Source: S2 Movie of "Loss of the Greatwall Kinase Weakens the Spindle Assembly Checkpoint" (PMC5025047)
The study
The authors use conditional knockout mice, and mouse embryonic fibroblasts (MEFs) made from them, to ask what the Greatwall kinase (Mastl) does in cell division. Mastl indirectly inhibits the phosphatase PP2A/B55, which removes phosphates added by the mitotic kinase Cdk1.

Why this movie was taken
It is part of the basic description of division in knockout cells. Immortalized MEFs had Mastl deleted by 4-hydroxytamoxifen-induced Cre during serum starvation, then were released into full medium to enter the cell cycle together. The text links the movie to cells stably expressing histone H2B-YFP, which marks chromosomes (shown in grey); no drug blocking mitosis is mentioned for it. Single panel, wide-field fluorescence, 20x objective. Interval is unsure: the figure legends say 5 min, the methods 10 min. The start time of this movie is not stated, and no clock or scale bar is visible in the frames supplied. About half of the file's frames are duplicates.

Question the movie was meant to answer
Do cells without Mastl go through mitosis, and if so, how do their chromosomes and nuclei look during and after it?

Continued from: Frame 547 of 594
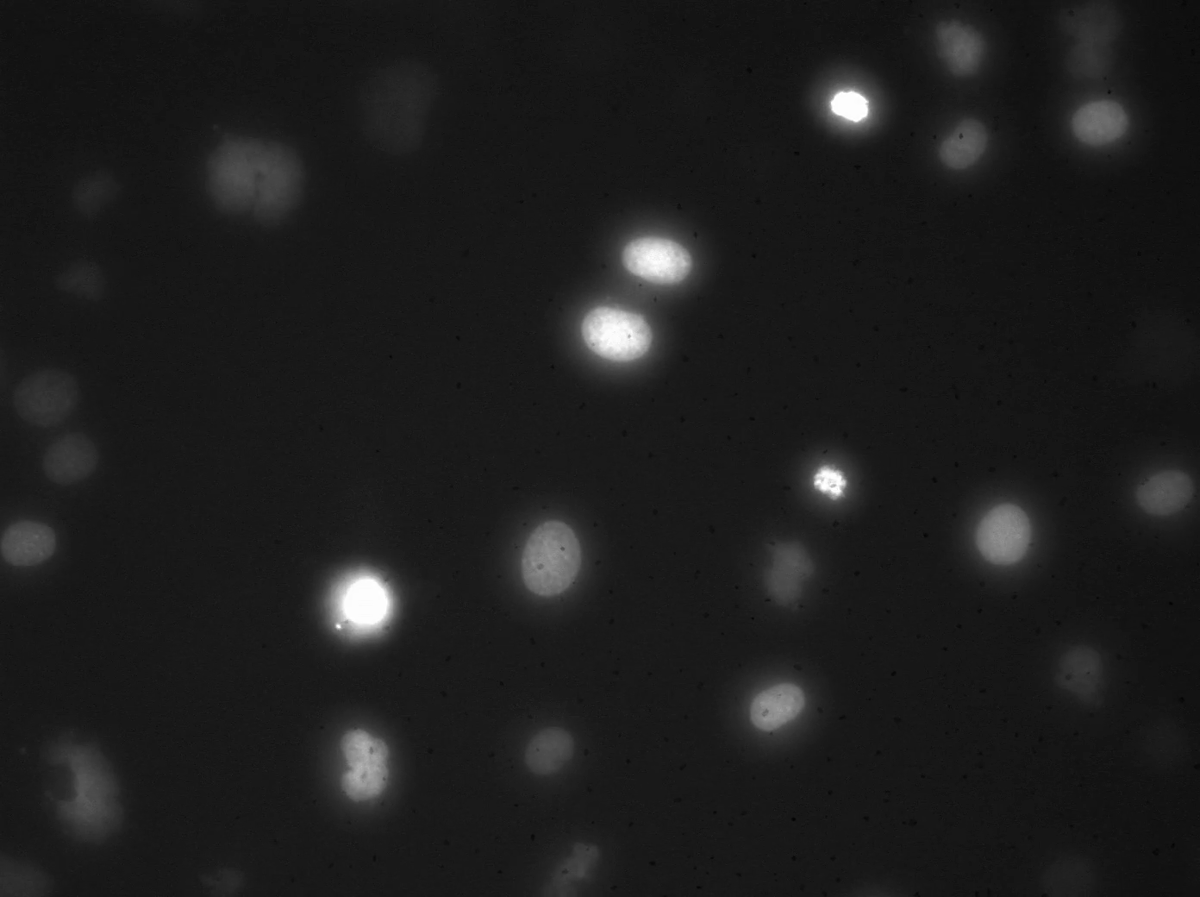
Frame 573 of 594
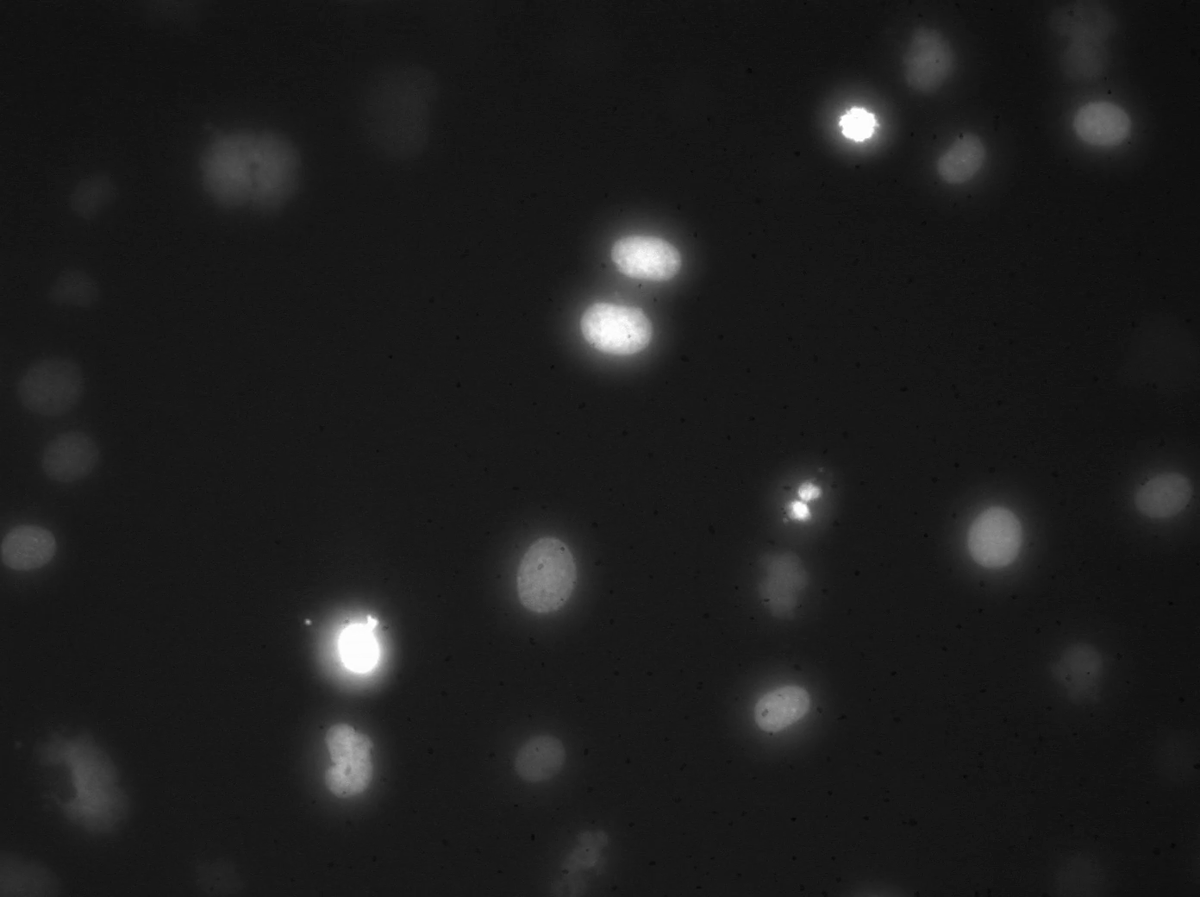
The cell above the lobed body right of centre ends its long prometaphase by starting anaphase, apparently without all its chromosomes aligned. Its granular cluster tightens into a short, uneven bar, with a tiny H2B-YFP-positive body already lying outside it. The bar loosens briefly, stretches abruptly into two joined masses, and becomes two small clumps lying very close together. Tiny bodies now sit beyond their outer ends, probably chromosomes left near the poles, as in the earlier right-of-centre cell. Because one was outside the bar before anaphase, incomplete alignment is likelier than fragments shed during separation.

This cell stayed condensed for about 72 frames, more than twice as long as that earlier cell, so a delay was real but temporary. A working spindle checkpoint could impose it, yet anaphase with chromosomes still outside the plate would fit a checkpoint too weak to hold, perhaps because PP2A/B55 was left uninhibited. In human cells, depleting MASTL lowers phosphorylation of the Mps1 site needed for its kinetochore recruitment [PMC6446832], but no checkpoint protein is followed here.

The cell below the upper edge stays condensed, and its chromosome mass gains a scalloped rim, resembling prometaphase with no plate. The most strongly labelled body develops a jagged projection while its small satellite moves outward; unaligned chromosomes and dying-cell fragments both remain possible. The lobed and notched nuclei persist.

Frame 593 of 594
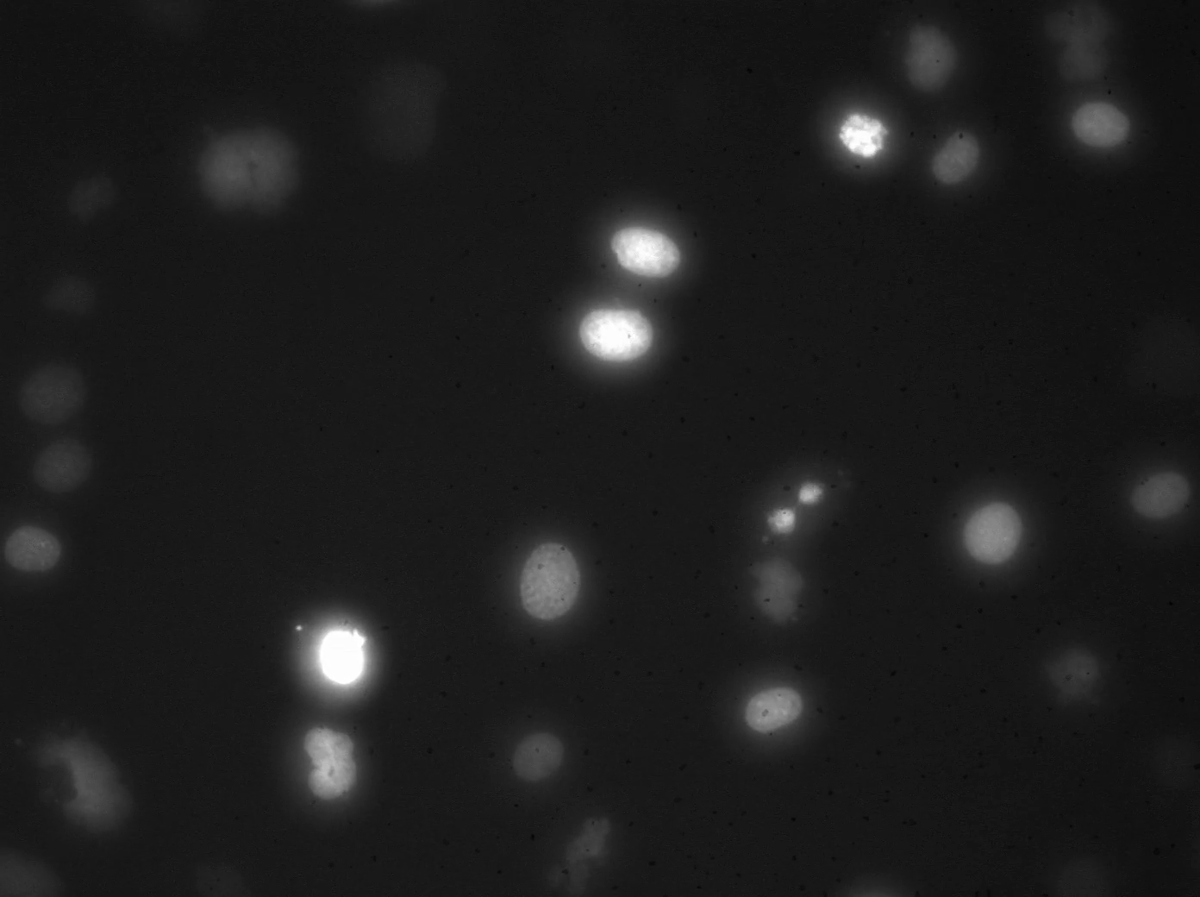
The cell above the lobed body right of centre does part its sisters: the two clumps steadily move to nearly twice their earlier spacing, with a clear gap between them. Their closeness was therefore an early stage of separation. Both remain small and bright, and the lower turns granular as it starts to loosen. Faint H2B-YFP-positive bodies stay beyond the outer ends, so these probable polar chromosomes risk becoming micronuclei.

The cell below the upper edge first draws its compact mass into a short, tilted bar, then abruptly loosens into a ragged cluster with gaps. It may have lost a partial alignment, rotated a plate into face view, or begun exiting without segregation; its outcome stays open.

The most strongly labelled body, its projection now tucked against it, shows neither plate nor division. The lobed, notched and C-shaped nuclei persist to the end. Cells without Mastl therefore enter mitosis and often complete it, but many segregate chromosomes poorly and rebuild misshapen nuclei. Without control cells, this movie alone cannot assign those defects to excess PP2A/B55.

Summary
Cdk1-cyclin B drives mitotic entry, and Mastl normally restrains the opposing phosphatase PP2A/B55 through ENSA and Arpp19. At least sixteen of these Mastl-deleted fibroblasts nevertheless show condensed mitotic chromosomes, one after another rather than in a single wave. Successive frames all differ, so if each is one time point the movie spans about 50 h at 5 min or 99 h at 10 min; because the interval is unsure, I time events by frame.

Two cells fully in view divide by frames 45 and 137, and both form two daughter nuclei that are still separate at the end. Two fainter cells at the edges leave mitosis in the same early period with no sister sets resolved (93, 137). From frame 287, many divisions go wrong: sisters stay bridged (287), barely part (329), or decondense while joined (389, 445, 547). Several become C-shaped, cleft or lobed bodies that persist to frame 593. Success continues alongside: a faint cell separates its sisters cleanly by 445, and another parts them after a long prometaphase (507–593). One cell separates its sisters widely (445), but they appear to reunite by 547. Early decondensation would fit unrestrained PP2A/B55, but no phosphatase activity is measured here.

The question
Yes, cells presumed to lack Mastl enter mitosis, and most of those followed also leave it. Entry is clear at frames 45, 93, 359, 389 and 507. Chromosomes condense and can form bar-like plates, even in a cell that then bridges (287), but segregation is often poor: bridges or joined masses (287, 389), probable polar chromosomes (445, 573, 593) and incomplete parting (329, 547). Afterwards, several nuclei are lobed, cleft or C-shaped (359, 491, 593), while the first pair end as smooth ovals.

The movie answers the descriptive question clearly for entry and partly for segregation and nuclear shape, because of saturation, focus and cells leaving view. It has no control cells and cannot show the cause. The companion movie of primary Mastl-null cells is not a control either, but it also shows a bridged pair of sisters drawing back together.

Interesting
1. Mitosis is not simply shortened. From condensed chromosomes to the first stretch, the first two cells take about 14 and 13 frames and three others 17–19, but later cells take about 30–37 and one about 72. The faint cell that separates cleanly by frame 445 takes only about 14. Remaining Mastl protein, escaped deletion or accumulated DNA damage could explain the spread. Low confidence in the cause, given few cells. Test: film, then stain the same cells for Mastl and DNA damage, with control cells alongside.

2. Two cells start anaphase with small chromatin bodies beyond the outer ends of the masses, after about 30 frames (359–389) and about 72 (507–573); in the second, a body lies outside the mass beforehand. The checkpoint may delay these cells but fail to hold them. In human cells PP2A-B55 opposes Mps1 recruitment to kinetochores, and MASTL depletion lowers the needed phosphorylation [PMC6446832]. Moderate confidence in the bodies, low in the mechanism. Test: image kinetochores, Mad2 and cyclin B1 at shorter intervals, with and without Mps1 inhibition.

3. Separated sister chromatin appears to reunite (445–547), and other cells keep one lobed body. Failed cytokinesis could yield tetraploid or binucleate cells; loss of MASTL is reported to cause segregation errors and cytokinesis failure elsewhere [PMC6095835]. Moderate confidence, since overlap could mimic fusion. Test: add membrane and lamin markers, use confocal imaging, and measure DNA content and later S-phase entry.

